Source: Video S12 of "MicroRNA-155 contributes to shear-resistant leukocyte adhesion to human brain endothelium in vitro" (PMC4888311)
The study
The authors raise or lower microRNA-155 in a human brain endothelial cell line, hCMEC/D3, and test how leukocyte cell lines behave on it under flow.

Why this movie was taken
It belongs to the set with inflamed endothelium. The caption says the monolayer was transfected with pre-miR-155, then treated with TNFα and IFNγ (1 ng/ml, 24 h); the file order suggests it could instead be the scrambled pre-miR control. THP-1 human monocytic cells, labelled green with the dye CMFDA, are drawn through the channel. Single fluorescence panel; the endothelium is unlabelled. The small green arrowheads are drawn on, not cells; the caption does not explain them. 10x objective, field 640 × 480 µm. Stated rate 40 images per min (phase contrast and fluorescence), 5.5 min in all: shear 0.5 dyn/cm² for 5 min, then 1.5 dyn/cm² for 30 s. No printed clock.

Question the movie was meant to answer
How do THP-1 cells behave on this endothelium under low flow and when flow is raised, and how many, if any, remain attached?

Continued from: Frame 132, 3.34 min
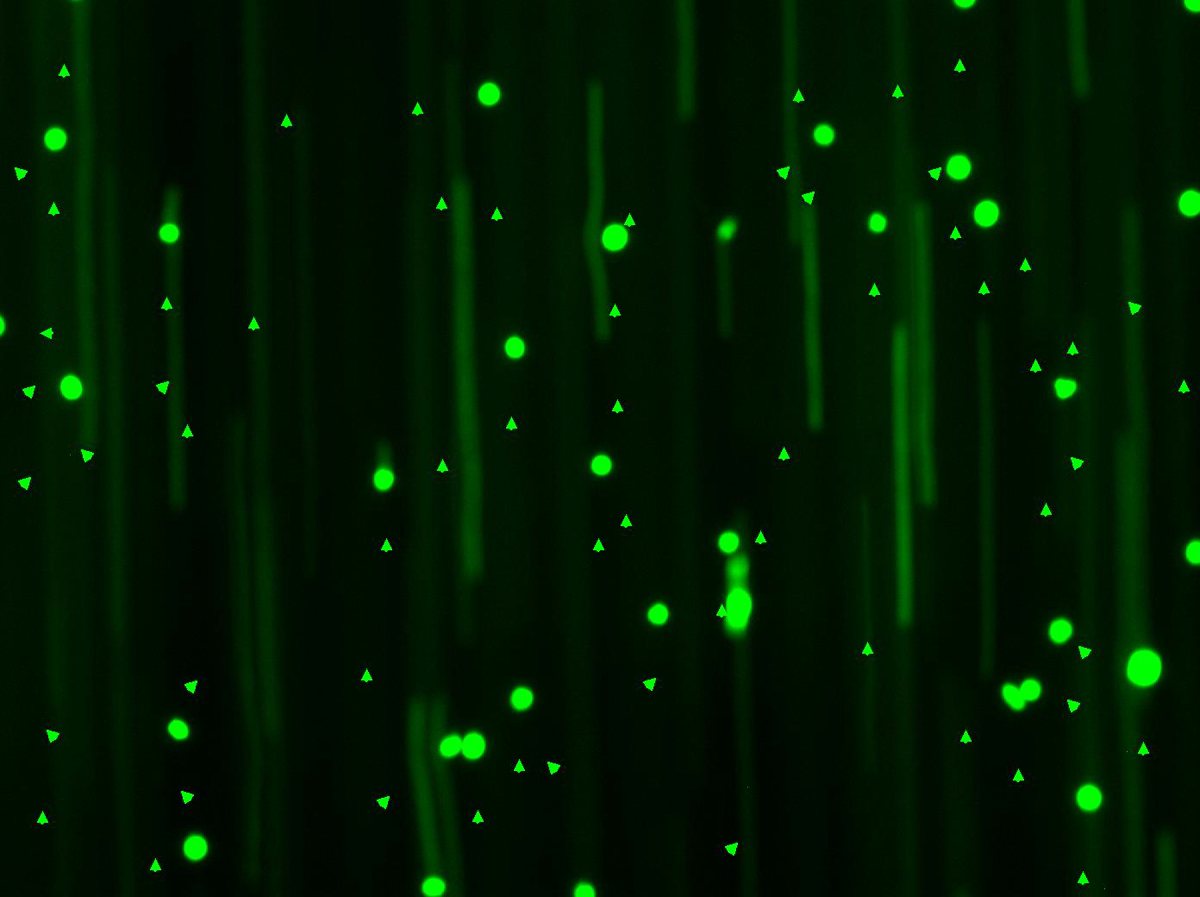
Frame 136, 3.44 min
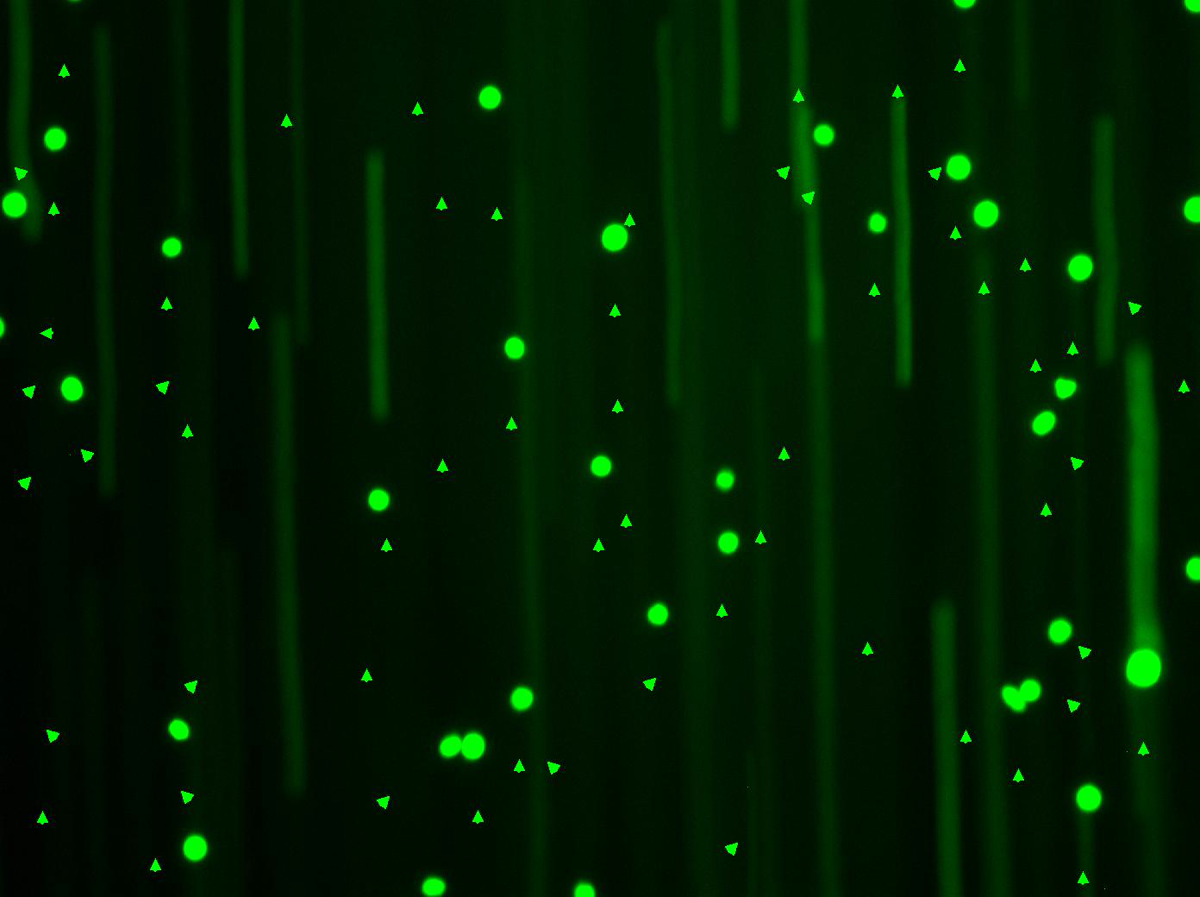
The inflamed endothelium is still gaining THP-1 cells: in 6 s the count rises from about 30 to 36, and no established cell leaves. Three of the four unproven arrivals stay, while the smearing clump disappears, probably carried off before enough bonds formed. Three others are new, one seen for only 1.5 s.

The bonds appear to be at different stages. One newcomer stops almost at once. Another slides about 8 µm, then holds; a third still creeps at about 2 µm/s. A cell near the field margin lurches about 46 µm in uneven steps, as expected if bonds break and re-form. What is probably one cell broke free, travelled about 130 µm within 1.5 s and was recaptured, so a failed hold need not end the encounter.

The largest cell or clump has now stopped, probably as integrin bonds accumulated. Many arrowheads point at a held cell about 40 µm upstream, strengthening the guess that they mark attached cells.

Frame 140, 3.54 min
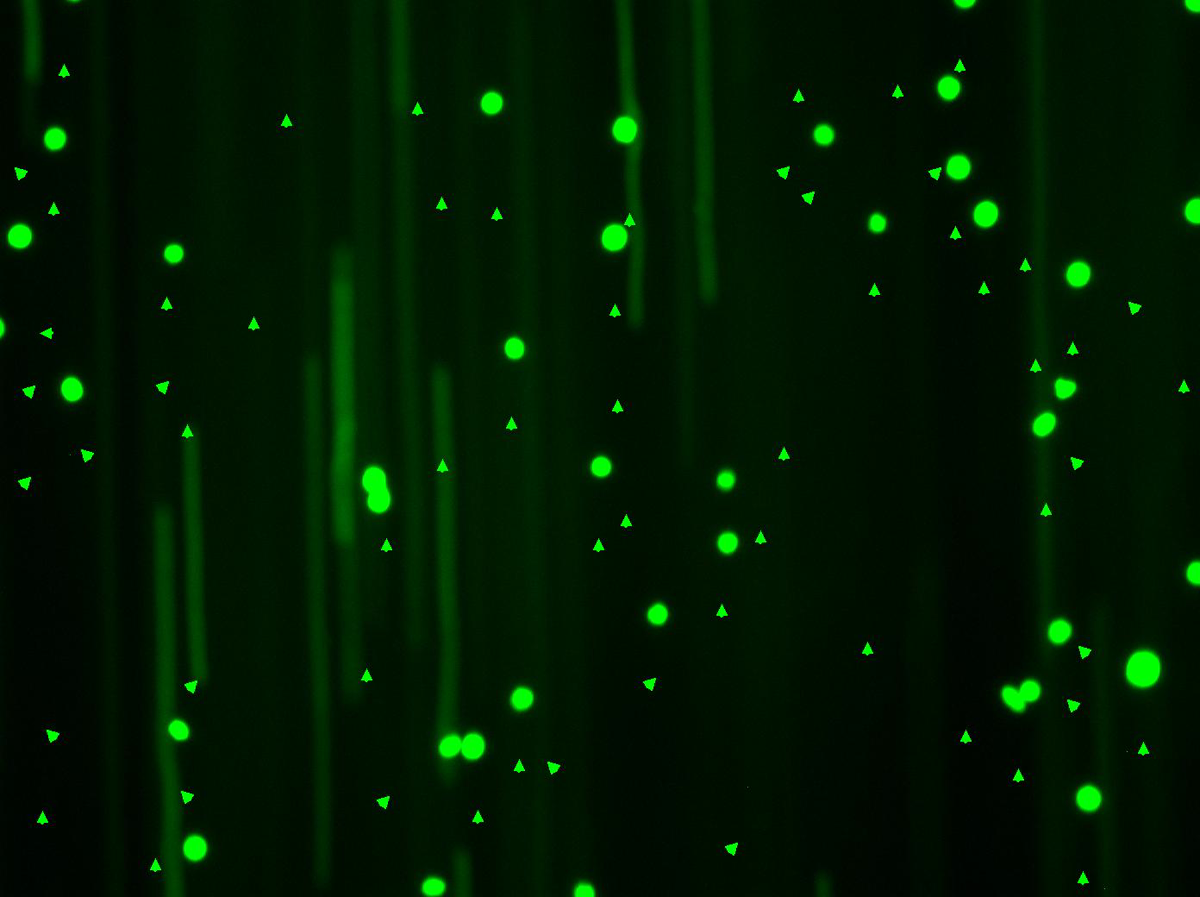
The endothelium goes on accumulating THP-1 cells without losing any resident: three arrivals raise the count from about 36 to 39 in 6 s, though one is still sliding at about 9 µm/s and is unproven. Another moved about 5 µm, then nearly stopped.

The third stopped directly against the upstream side of a held cell and has stayed for 3 s without dislodging it. The resident may have blocked or slowed the newcomer, or bound it cell to cell, as leukocytes can in other systems; a chance landing remains possible. The resident's hold withstands the added load, consistent with firm integrin bonds.

Capture still fails for some. One cell slowed to a compact shape with a short smear behind it, but was gone 1.5 s later, probably because its first bonds broke. A resident near the field margin advances about 17 µm, pausing midway, so its bonds probably still turn over. Most others barely move, so the attached population is increasingly stable at this low shear; the higher-flow test is still to come.

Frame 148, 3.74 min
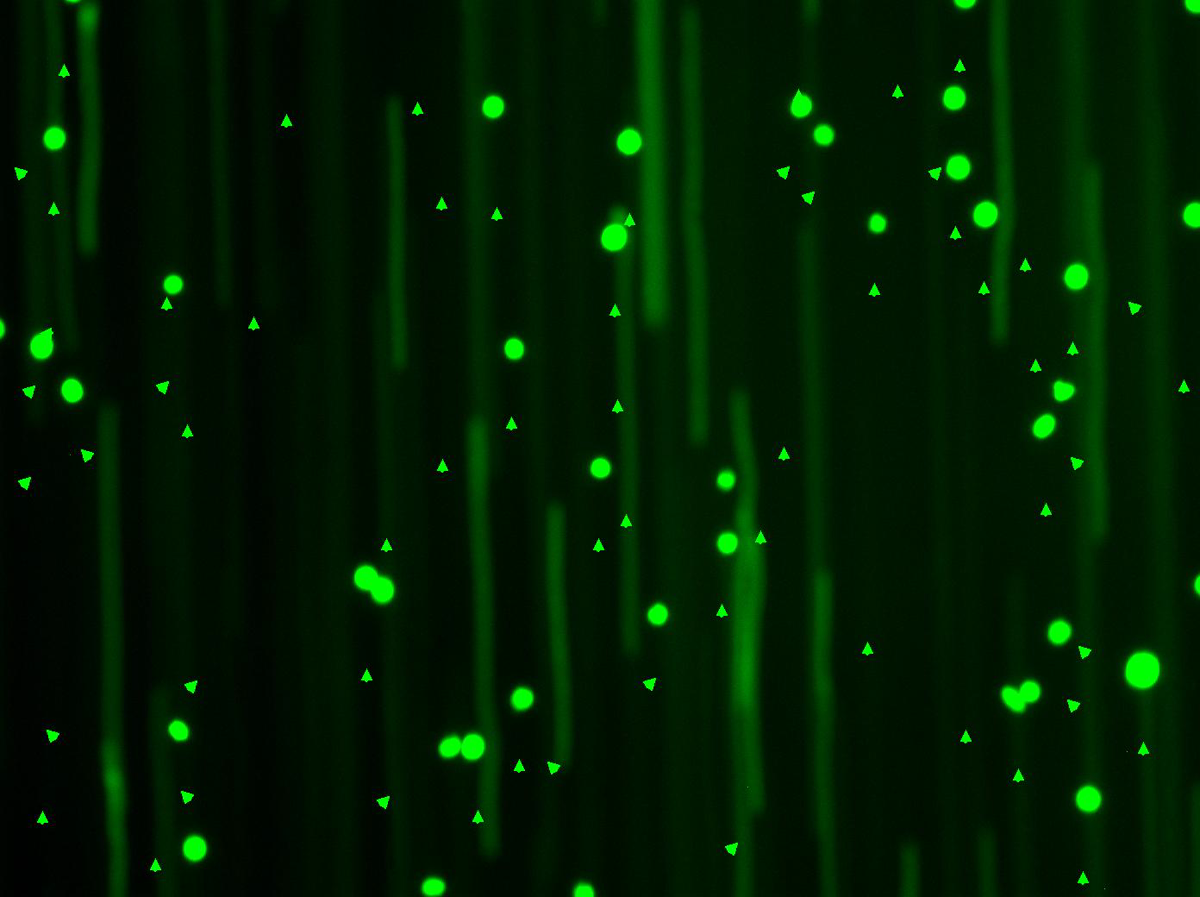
The endothelium still holds every attached THP-1 cell, and one arrival that has stayed for 6 s raises the count from about 39 to 40. The main change is in how firmly some cells are held.

The flow-aligned pair, apparently formed by the recent landing, gave way: it tumbled about 50 µm downstream in 6 s, then moved only about 2 µm in the next 6 s. I was therefore premature in saying that the resident's hold withstood the added load. The partners stayed together while travelling and turning, which favours cell–cell binding over simple blocking. Probably the doublet's larger drag broke bonds faster than they formed, until new contacts, perhaps VLA-4 on VCAM-1, stopped it.

A single cell near the field margin braked similarly, from nearly 20 µm/s to below 1 µm/s over about 60 µm. Another, which had crept only a few micrometres in the 6 s before this interval, moved about 17 µm in jerks. Most others barely shifted, so the attached population remains mixed: firmly held cells beside ones whose bonds still turn over under low shear.

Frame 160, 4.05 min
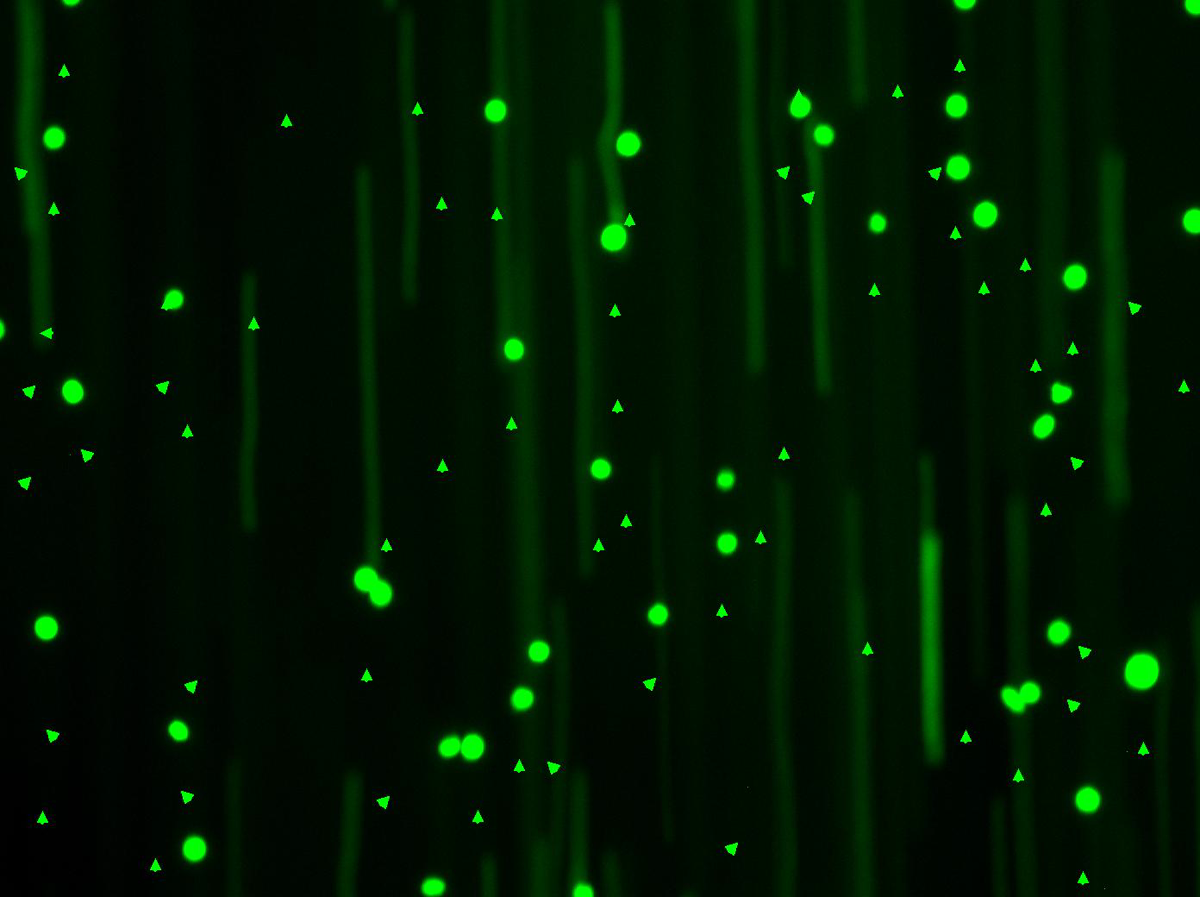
Recruitment has nearly stalled over these 18 s: the endothelium holds about 40 THP-1 cells, with one loss roughly offset by one arrival, seen only now and unproven. Passing cells remain plentiful, so delivery alone probably does not explain the pause, though chance could.

Near-wall contacts are still failing. One cell lurched in jerks, leaving a beaded trail of about 80 µm, then was gone. Another landed against an attached pair and left within 3 s without shifting it, so touching a resident does not ensure capture.

Holds also fail. A resident near the upstream left margin vanished as a cell appeared about 150 µm downstream within 3 s and held for the next 15 s; this is probably one cell released and recaptured. A cell at the opposite margin crept, then sped from about 5 to 17 µm/s and disappeared, as if bonds broke faster than they re-formed, though it may have left sideways.

Most others barely moved, consistent with firm integrin adhesion at low shear.

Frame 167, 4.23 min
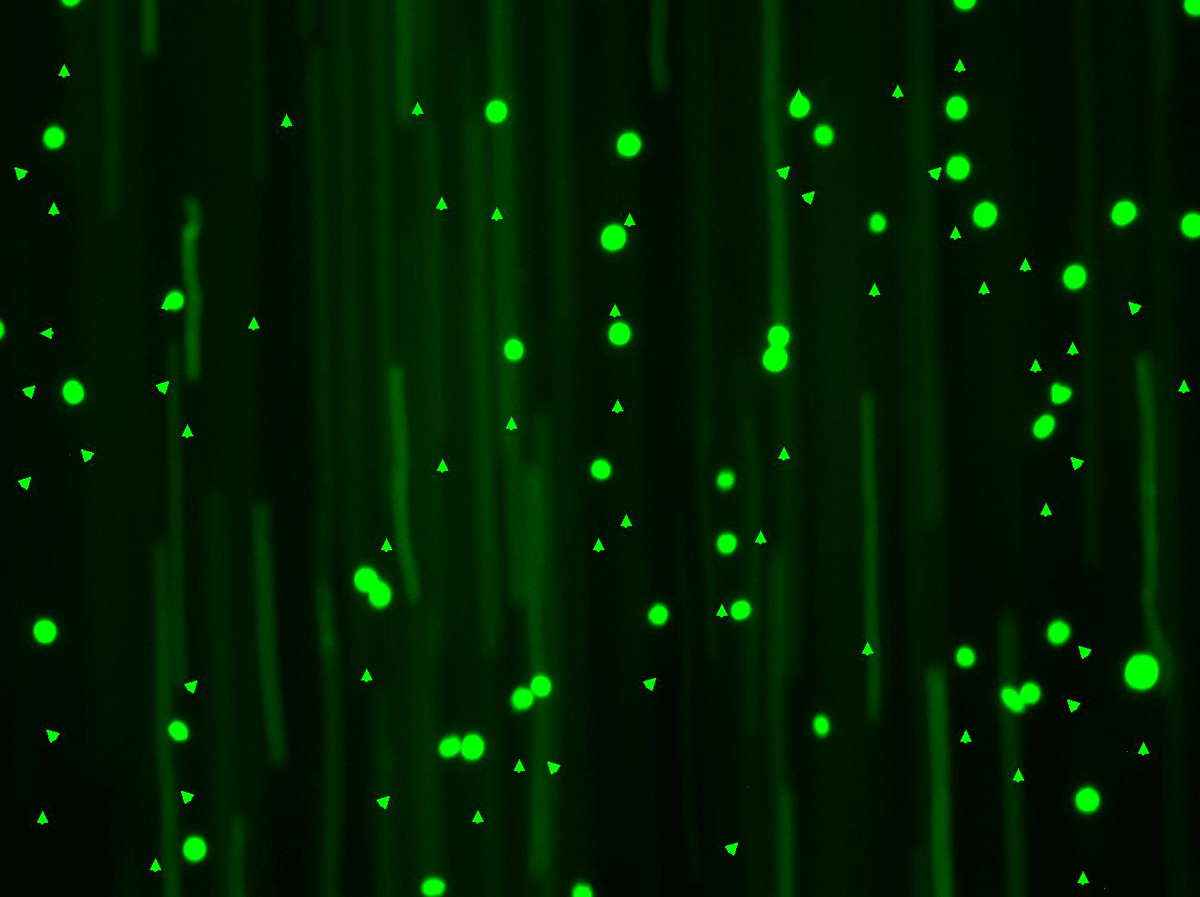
The endothelium has resumed capture without losing a resident: seven THP-1 arrivals raise the count from about 40 to 48 in 11 s. The stall I described was therefore probably chance or brief uneven delivery, not saturation. Two arrivals have been seen for only 1.5 s and are unproven.

Arrest is mostly quick. One cell smeared, stopped, slid a few micrometres and has held for about 9 s. Two arrived as a touching pair and drifted only about 3 µm, so they may have been bound before landing. Another slowed from about 4 to below 1 µm/s within 3 s, as expected if integrin bonds were accumulating.

Other contacts failed. One cell paused with a smear behind it, then vanished. Another appeared beside a resident, was probably swept about 50 µm onward, then disappeared; the resident barely moved. The cell that had only just arrived at the end of the stall lurched about 9 µm, then crept until it touched a firmly held neighbour, so its bonds still turn over.

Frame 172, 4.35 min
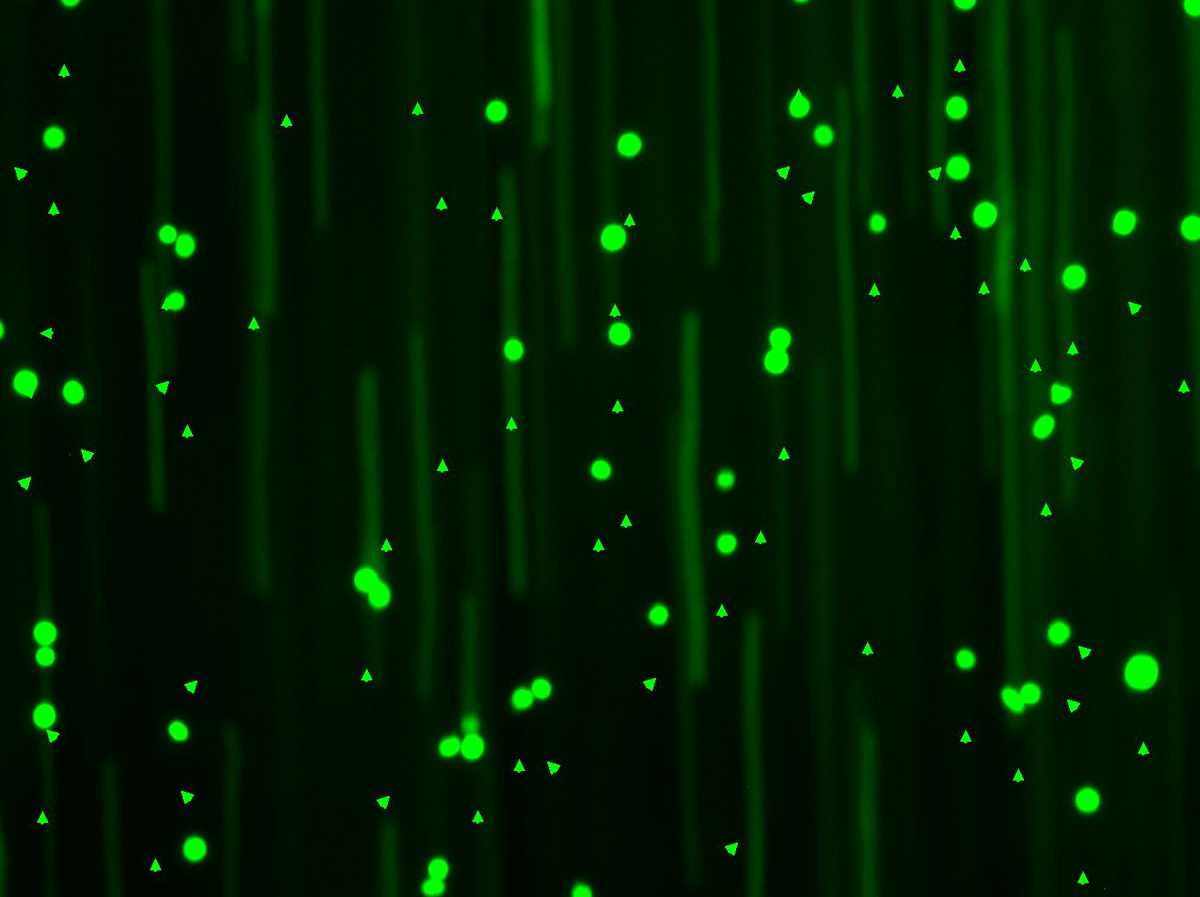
Capture on the endothelium again outpaces release: eight THP-1 cells arrive and two leave, raising the count from about 48 to 54 in 7 s. Three arrivals are seen only now and remain unproven.

Contact with held cells now seems to help capture. Four arrivals stopped against another cell, a lot for a sparsely covered monolayer. One lodged on a resident's upstream side and has barely shifted for about 4 s; another settled just downstream of a resident, where simple blocking cannot explain the stop. Slowed flow in the resident's wake or cell–cell binding, mediated by L-selectin and PSGL-1 in other leukocytes, could contribute, though chance remains possible.

Elsewhere, one newcomer slid about 10 µm after braking, and another creeps at about 2 µm/s, probably still adding integrin bonds. A multi-lobed clump resolved into a touching pair, moved about 12 µm, then vanished. The two lost cells barely moved before disappearing, so a brief stationary hold does not guarantee firm adhesion.

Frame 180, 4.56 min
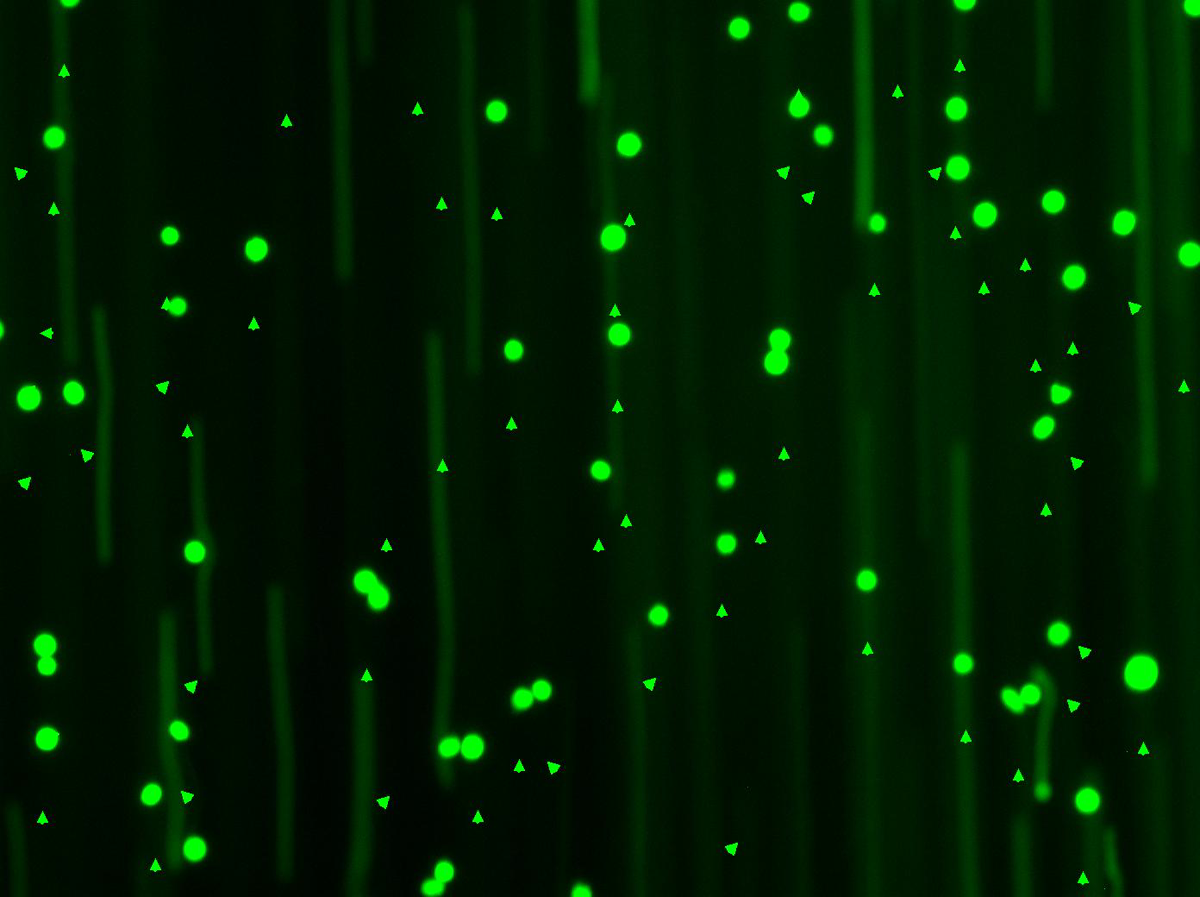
The endothelium keeps accumulating THP-1 cells: six arrivals and two departures raise the count from about 54 to 58 in 12 s. A seventh, still smearing past, is unproven.

One departure was probably not final. A member of a pair disappeared as a cell appeared about 110 µm directly downstream within 1.5 s; that cell has since lurched some 50 µm in uneven steps, as if short-lived bonds carry it without arresting it. The other departing cell slipped past the resident it had touched, leaving that resident in place. All six arrivals settled clear of other cells, so my suggestion that contact helps capture now looks weaker.

Arrest itself varies. One newcomer braked from a smear and has held for 8 s; another travelled about 60 µm in 7.5 s, slowing step by step from about 14 to 2 µm/s, probably as integrin bonds accumulated. A few older cells creep 8–14 µm, but most barely shift. The higher-shear test has not visibly begun.

